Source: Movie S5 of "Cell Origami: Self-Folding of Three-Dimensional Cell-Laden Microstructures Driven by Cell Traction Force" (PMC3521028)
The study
The authors make flat parylene microplates, 3–4 µm thick, on glass over a thin gelatin layer, coat them with fibronectin and grow cells across neighbouring plates. The glass between the plates carries a polymer (MPC) that stops cells attaching. They ask what the cells' own contractile force, called cell traction force, does to plates of different layouts once these are freed from the glass.

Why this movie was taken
It is one of several films of different flat plate layouts, here without a flexible joint. The matching figure used NIH/3T3 mouse fibroblasts; the movie caption does not name the cells. In this approach the plate edges are pushed with a glass tip on a micromanipulator to trigger detachment. Imaging is phase contrast, greyscale, one panel, with no fluorescent marker. The label reads "speed: x1"; no clock is printed and the frame interval is not given. The scale bar is probably 50 µm, as in the matching figure.

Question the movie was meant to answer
What happens, if anything, to the shape and position of the cell-covered plates around the time they are pushed with the tip?

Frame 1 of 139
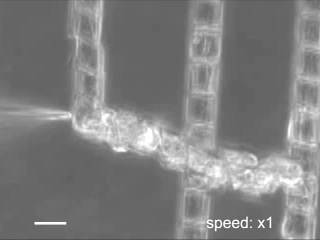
The system is a set of adherent cells, probably NIH/3T3 fibroblasts, spread across rows of fibronectin-coated microplates. In fibroblasts generally, integrins grip the fibronectin and link it to actin bundles, which myosin II shortens. Cells spanning a gap between plates therefore pull the plates together. While gelatin holds the plates to the glass, the glass bears that load and the cells stay flat under tension. The experiment asks what this stored tension does once the tip breaks the plates' hold. Cells pull along the upper face, above the middle of each plate, so freed plates could hinge toward the cell side.

The release has apparently already begun. The middle and right rows still lie mostly flat, their plate outlines regular and fine lines, probably cell edges or stress fibres, running along them. The left row is flat only above the tip, where its seams look skewed, perhaps already strained. At the tip it turns into a thick, phase-bright, crumpled cord lying across the other rows, and the glass below is bare. This cord is probably the row's freed part, folded or rolled up with its cells. One frame cannot separate cell contraction from dragging by the tip; if cells drive it, folding should advance along plates the tip does not touch.

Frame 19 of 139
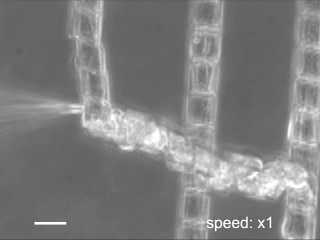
The cell layer is holding the left row together as a chain while the tip pushes it sideways. The plates just above the tip swing toward the middle row, by roughly 15 µm if the bar is 50 µm, mostly in the second half of the interval, and keep pace with the tip. Plates higher up stay put, so the row now bends gradually across several plates. The moving plates have therefore probably lost their grip on the gelatin, while cells spanning the seams, through their adhesions and actin bundles, keep them linked to their neighbours.

The crumpled cord shifts the same way with its overall folded shape kept, and the rows beneath barely move, so it probably lies over them without firm attachment. No clear new folding travels up the row. This motion is thus explained mainly by the push; cell contraction may be holding the cord compact, but the freed plates above the tip have not visibly rolled up on their own.

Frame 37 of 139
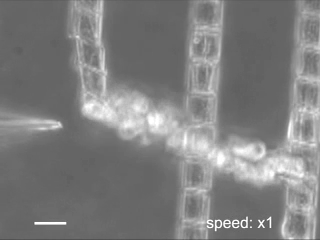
The cell-covered row now starts pulling itself together, and it does so as the tip lets go. While contact lasts, the row and cord merely follow the tip back, recovering about half of the pushed distance, which fits elastic recoil of the bent row. Around frame 29 contact is lost, and the cord then moves promptly toward the attached part of the row, by roughly 25 µm at the middle row over the interval if the bar is 50 µm, nearly all of it after release. The tip retreats the other way and then stops, so dragging is an unlikely cause. The lowest plate, until then recognisable below a slanted seam, brightens at its free corner and merges into the cord. Actomyosin tension across the seams, no longer opposed by gelatin or tip, probably folds it toward the cell side; some elastic recoil may still contribute.

The cord blurs as it moves, suggesting that it lifts off the glass, and it uncovers part of the middle row, whose plates remain in place, consistent with no firm attachment between them. The next plates stay flat but their seams slant, so they are probably strained yet still held. This is the first sign here of folding that advances without the tip.

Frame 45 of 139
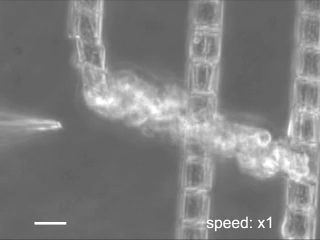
The cells are now folding the next plate with no tip contact, which strengthens the case for stored cell tension as the driver. The tip stays still, clear of the row, while the lowest flat plate of the left row loses its sharp outline, brightens and seems to shorten as its lower end tips into the cord. Its upper seam and the plates above it hardly move, so gelatin probably still holds them there. As each plate lets go, actomyosin in cells spanning the seam can probably shorten and hinge it toward the cell side.

The cord is carried along, shifting roughly 25 to 30 µm up the middle row if the bar is 50 µm, with little movement at its far end. It therefore swings like a loosely trailing tail, perhaps slowed by fluid drag or contact with the right row. Its internal pattern also changes, suggesting that it is rolling as well as shifting. Elastic recoil could still contribute, but would not readily explain the plate folding.

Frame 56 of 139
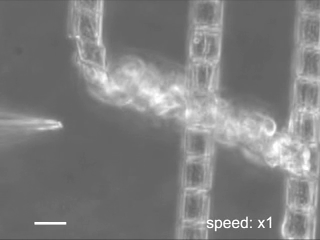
The cells have now largely drawn the lowest plate of the left row into the cord, so the folding front has climbed to the next seam. That plate loses its flat outline progressively, leaving a disordered, bright, tapering stretch, while the plate above keeps sharp edges and hardly moves. Its slanted lower seam now stands out and probably serves as the new hinge, with gelatin still holding the plate above. Folding plate by plate, with the tip motionless and clear, again fits stored actomyosin tension released as each plate detaches. If x1 means real time, this is too quick to need cell migration or new growth.

The cord follows, moving roughly 25 µm up the middle row if the bar is 50 µm and uncovering plates that stay in place. Its far end now shifts slightly too, and a rounded fold within it turns and changes shape, supporting rolling or twisting as well as passive carriage. Whether the cells in the cord are still shortening cannot be resolved here.

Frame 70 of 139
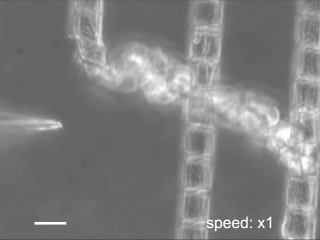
The cells are tightening the stretch they have just folded, and the next plate up may be starting to give way. The tapering link below the slanted seam narrows into a thin, bright neck. By the end that seam has lost its crisp line and the plate's lower corner is being drawn in, while its upper seam stays put. Cells bridging the seam probably pull on its free lower edge while gelatin still holds the rest. The tip remains still and clear, so tension within the row again best explains the change.

The cord moves up the middle row by roughly 25 to 30 µm if the bar is 50 µm, at a nearly steady pace that is slower than just after release. Smooth slowing of this kind would fit tension running down against fluid drag and the cells' own viscous resistance; if gelatin contacts are failing one after another, they do not show as separate steps. Rounded loops emerge along the cord, suggesting that folded plates are curling or turning, though refocusing as the cord changes height could contribute. Its far end travels much less, so the cord still pivots as a trailing tail.

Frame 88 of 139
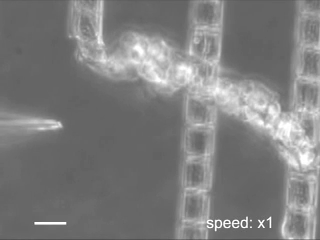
The cells are still drawing in the partly released plate at the end of the left row, but more slowly. Below the notch in the row's edge, this plate looks shorter and its lower seam has dissolved into bright, crumpled texture, while the neck swings up to leave the row more nearly sideways. The straight stretch above the notch holds its place, so gelatin probably still anchors it and the bend there acts as the hinge. With the tip still, actomyosin tension remains the likeliest cause, though elastic recoil could help turn the neck.

The cord follows by roughly 20 µm at the middle row if the bar is 50 µm, uncovering another intact plate, and its pace falls to less than half by the end. Its far end only creeps the same way. Folds beyond the middle row sharpen into edges with little rearrangement, so the cord has probably settled closer to focus and the edges of single plates begin to show. The slowing could mean that the remaining gelatin hold now resists the cells' pull, or that the tension in the freed part is running down.

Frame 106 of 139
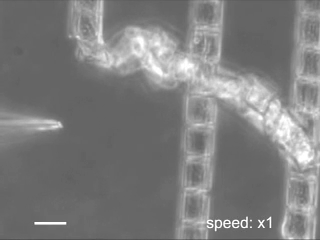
The freed part of the row is now mainly settling into a new shape, while folding at its attached end has almost stalled. The partly released plate below the notch draws in only slightly and its link to the cord bends into a sharper kink. The row above the notch does not move, so gelatin there probably still balances the cells' pull.

Beyond the middle row, the cord changes gradually from a lumpy mass into a smoother, arched rod, on which flat panels can be told apart. Dark boundaries cross it obliquely and others run along it, meeting at corners. The panels are about as long as one plate of the flat rows, so they are probably single plates, still linked by cells and not crushed together. Panels on either side of a lengthwise boundary seem to face different ways, which suggests that plates are wrapped around the rod's axis, perhaps as a tube, with cells inside; an open bore cannot be seen. Residual contraction, elastic relaxation or untwisting could each produce the slow change, and settling into focus also sharpens the boundaries. The cord shifts about 10 to 12 µm at the middle row if the bar is 50 µm, and its far end hardly moves. With the tip still, most of the readily released tension has probably been spent.

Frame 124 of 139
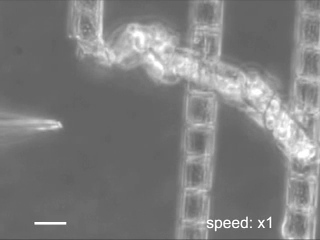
Folding no longer advances along the row, but the freed part has not yet come to rest. The partly released plate below the notch draws in only a little, and the row above holds still. Gelatin there probably still carries the cells' pull, so a sharp boundary persists between anchored and folded plates.

What remains is a slow, steady creep. The kinked link, the folds between the rows and the panelled rod all move up together, by roughly 6 to 7 µm if the bar is 50 µm. The far end slides about half as far, uncovering part of a right-row plate that stays flat, so the cord's tail is free to slide. The very bright patch beside the middle row gradually fades into finer texture, probably as a fold tilts or flattens, though a height change would look similar. The boundaries between panels persist along the rod, consistent with cells still linking the plates. Slow residual contraction and passive relaxation cannot be separated here.

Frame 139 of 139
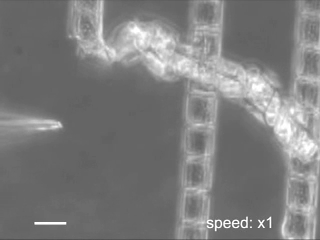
The freed row ends the movie as a compact, linked chain that is still creeping slowly. The anchored plates do not move and the partly released plate below the notch barely changes, so the remaining gelatin hold still appears to match the cells' pull there. The rod and its link move up by only about 4 to 5 µm if the bar is 50 µm, but the rod has hardly slowed and its tail slides about as far over the right row, so true balance is not reached. The bright lobe between the left and middle rows dims and flattens, while the tail's brightest patch breaks into finer texture, probably as folds tilt or settle into focus. The panel boundaries persist, so the chain is not unrolling.

Overall, a local push was followed by folding that began as the tip let go, advanced about two plates and then stalled, best explained by stored actomyosin tension released where gelatin failed. The product is irregular near the attached end but divided into plate-sized panels, perhaps tube-like, beyond the middle row. How most of the cord formed was not filmed, and without cell-free or myosin-inhibited plates, elastic recoil cannot be fully excluded.

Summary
Fibroblast-like cells, probably NIH/3T3, grip fibronectin-coated plates and span the seams between them. In such cells, actomyosin pulls on adhesions. While gelatin anchors the plates, that pull is balanced; once it fails, the plates can hinge toward the cells. No clock is printed, so times are frame numbers.

At frame 1, much of the left row is already a crumpled, cell-covered cord lying across the other rows. To about frame 19, the tip pushes the row sideways and linked plates follow; as the tip backs off they spring about halfway back. Contact ends near frame 29, and the cord at once starts moving toward the anchored part. The lowest plate has merged into it by frame 37, the next folds by frame 56 and a third partly by frame 88. Folding nearly stalls at a notch by frame 106, where gelatin probably still holds. From release the cord travels roughly 140 µm along the middle row if the bar is 50 µm, fast at first and then ever more slowly. It ends as an arched chain of plate-sized panels, still creeping at frame 139. The other rows stay largely flat.

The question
Partly answered. The cell-covered plates do change shape and position: they leave the flat row, fold into a cord and draw it toward the anchored part. The push and elastic spring-back explain the displacement up to about frame 28. Frames 29–70 are the strongest evidence for cell traction, because motion starts as the tip lets go and folding advances plate by plate while the tip is clear and, from about frame 34, still. Frames 106–139 show the stall and a retained, compact shape, not a return to flat.

Sister films support this reading: cell-covered pairs fold after a push while unpushed pairs stay flat, and many cross-shaped nets close over about 70 h with no tip in view. In related work, NIH/3T3 cells bridging plates act as hinges and fold them within 2 min once an alginate layer is dissolved (PMC5852161).

The movie does not show how most of the cord first formed. It also lacks cell-free or myosin-inhibited plates, so elastic recoil remains a possible contributor. Phase contrast shows neither force nor depth, so fold angles are unknown.

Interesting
First, the cord starts moving as tip contact ends and then slows smoothly, without clear bursts. Stored tension running down against fluid drag and the cells' own viscous resistance would do this; a firmer gelatin hold at the notch may set where folding stops. I am fairly sure of the time course, less of the cause. Timed imaging with blebbistatin, a more viscous medium or varied gelatin thickness would separate these.

Second, the cord moves as one chain through pushing and folding, and plate-length panels reappear along it. Cells bridging the seams may be its mechanical links. I am fairly sure the plates stay linked, but not that cells alone link them. Cutting single bridging cells with a laser, with labelled actin and adhesions, would show which carry load.

Third, beyond the middle row the rod shows boundaries running along it as well as across. Plates may therefore wrap around its axis into a tube with the cells inside, though twisting or a focus change could mislead. Confidence is low to moderate. Confocal sections through labelled cells and plates, in rows filmed from before release, would show whether there is a bore and how it closes.

